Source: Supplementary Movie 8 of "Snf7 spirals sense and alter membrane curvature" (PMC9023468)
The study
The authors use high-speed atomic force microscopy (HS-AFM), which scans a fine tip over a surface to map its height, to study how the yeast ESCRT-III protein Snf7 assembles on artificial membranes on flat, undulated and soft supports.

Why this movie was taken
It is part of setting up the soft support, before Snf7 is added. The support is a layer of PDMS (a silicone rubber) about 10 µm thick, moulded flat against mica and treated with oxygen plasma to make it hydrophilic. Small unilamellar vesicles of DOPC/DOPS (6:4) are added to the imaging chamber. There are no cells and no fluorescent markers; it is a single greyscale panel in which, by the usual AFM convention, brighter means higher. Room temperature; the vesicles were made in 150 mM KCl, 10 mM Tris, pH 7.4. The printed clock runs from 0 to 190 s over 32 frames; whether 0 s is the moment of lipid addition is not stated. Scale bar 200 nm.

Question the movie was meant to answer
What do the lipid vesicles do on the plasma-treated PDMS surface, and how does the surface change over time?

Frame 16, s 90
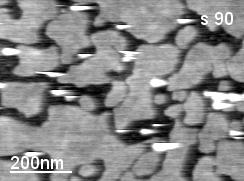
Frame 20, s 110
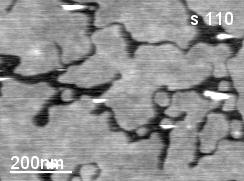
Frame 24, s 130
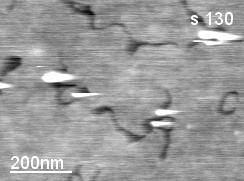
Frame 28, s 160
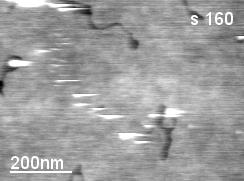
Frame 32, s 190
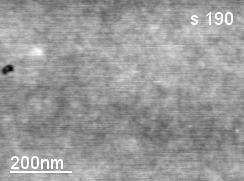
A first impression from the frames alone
Rows of brief tall streaks trace a channel in the scan in which it is found closed, and some cross membrane that is already sealed. Seen: at 155 s the winding channel is open. At 160 s it is gone, and short tall streaks on separate scan lines step along much of its former path to the T-shaped gap. The same row begins on closed membrane, near the old left seam. At 155 s a fainter oblique row leads down to the pit left by the ringed disc. Streak rows also lie on the corner channel just before it fills. Inference: one mobile vesicle pushed or hopping ahead of the tip could be recorded once per line and deposit lipid when it reaches a rim. Alternatives are many small vesicles docked on rims, or a recently healed seam that still binds vesicles. If the tip carries lipid into gaps, late sealing is partly made by the imaging.

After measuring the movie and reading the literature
Brief vesicle streaks along closing membrane gaps
In one scan of an artificial membrane, brief bright streaks line a gap that has just closed; they look like loose lipid particles touched by the scanning tip, and whether they helped to close the gap cannot be told from this movie.

What cannot be settled comes first. The tests that would decide this, trace against retrace, a pause in scanning and raw heights, need data that the movie does not hold. For the last gaps (145-170 s) the closure test made here has no power: even an added 20% closure beside streaks would read as 0.8 sd. So whether the tip or the streaking particles seal these gaps is open.

The observation is real. Vesicles on PDMS spread into patches, and the last bare strips narrow to winding channels. At 155 s one such channel is open; at 160 s it is level with the membrane along nearly its whole path, also on lines without a streak. Eight short saturated streaks lie on or near that path, to within about 38 nm; 3-5% of displaced copies fit as well. In this scan 8 of 15 streaks lie on just-closed gap, against 0-2 in each of 14 other late scans. It is one scan of one movie. The streaks are brief: 8-21% reappear one scan later at 155-170 s, against 32-76% up to 65 s, although reappearance was also nil at 110-120 s, when few were present.

The best reading, inferred, is several loosely held vesicles or lipid scraps at rims and on the closing seam, each caught for a few lines. Separate streaks share 5 of 27 streak-bearing lines at 155 s and 5 of 51 at 160 s, so the field holds more than one object. Within the winding row, however, no line shows two, and one hopping vesicle there is not excluded. Poorer tracking may contribute: some gaps look shallower at 155-160 s.

Over the longer window, 70-170 s, streaks do not speed closure. At matched rim distance it is 0.247 near streaks and 0.242 expected (p = 0.35), where an added 5-10% would have been seen. At 125-170 s, 46 gaps with a streak and 41 without closed alike (0.45 and 0.46).

Movie 1, on another support, has streak rows in narrowing channels: 61% of 400 lie near a gap, 30% by chance. It does not repeat the row on a closed channel: 33 of 400 lie on just-closed gap, and none on its diagonal channel after closure. Lasting seam memory has one weak match and one failure.

The source paper reports bilayer formation only; Figs 1 and 6b and the supplement do not discuss streaks. Streaks from tip-vesicle contact, tip-dragged lipid and holes filling under scanning are already described (PMC3588056). What is left as new is one scan's row on a just-closed channel.

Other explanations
1. One vesicle pushed or hopping ahead of the tip along the winding row, possibly leaving lipid, about 15%. For: one streak per line within that row; x mostly advances with y. Against: 1 of 7 steps runs backwards (x 96 to 144 to 118 to 134); the 155 s faint row runs the opposite way; no closure effect where testable. Not excluded: trace/retrace data are absent and slow-scan direction is unknown.
2. Tip contamination or looser feedback, about 15% as main cause; probably contributes. For: T stem rises from about 21 (150 s) to 65-78 (155-160 s), left gap from 15 to 73 (160 s, partly streak-covered); Movie 9 bursts track line noise. Against: stripe noise is 6.3, 7.0, 7.5 at 150-160 s and higher at 130 s (10.2) without such a burst; the lower-left gap stays dark (9) at 160 s; the channel stays closed in the quiet scans at 180-190 s.
3. A seam that stays sticky for tens of seconds after healing, about 7%. For: faint 160 s column overlaps the seam of 120-130 s, p = 0.016, uncorrected over four tests. Against: the 155 s row does not match old seams (p = 0.35 and 1.0); only 3 of 15 streaks at 160 s lie on older membrane; none on Movie 1's closed diagonal channel.

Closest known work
PMC3588056 (opened), nearest: AFM of DOPC and DPPC bilayers on mica. A DPPC vesicle layer "can be partially fused by the tip as indicated by the horizontal streaks"; the tip drags DOPC together on sparse samples; vesicles are dislodged at higher force; some holes fill even under light scanning. Same: streaks as tip-vesicle contact and tip-altered lipid. Different: conventional AFM on mica, no time series along a closing channel. Left as new: only the one-scan row on a just-closed channel on PDMS.
PMC9097520 (opened): giant vesicle patches on plasma-treated PDMS and glass; lipid patches fuse spontaneously, polymer patches keep about 100 nm gaps. Same support; no streaks in the passages read.
PMC11869362 (abstract only): fluorescence kinetics of SLB expansion on nanowires; no tip.
Six searches returned no report of streak rows tracing a just-closed seam.

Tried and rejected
Pooled closure near streaks looked higher (0.37 against 0.21) but counted streak-masked pixels and ignored rim distance; matched, the difference vanished. Spiked controls: the matched test works over 70-170 s but not over 145-170 s. Rim pixels close more than deep ones, 0.39 against 0.07, shows only that closure is measurable. Old-seam overlay for the 155 s row: no match. Drift below 1 px. Slow-scan direction from new patches beside streaks: 11 above, 3 below, not decisive. Cannot be run: trace/retrace comparison, paused scanning, raw heights.

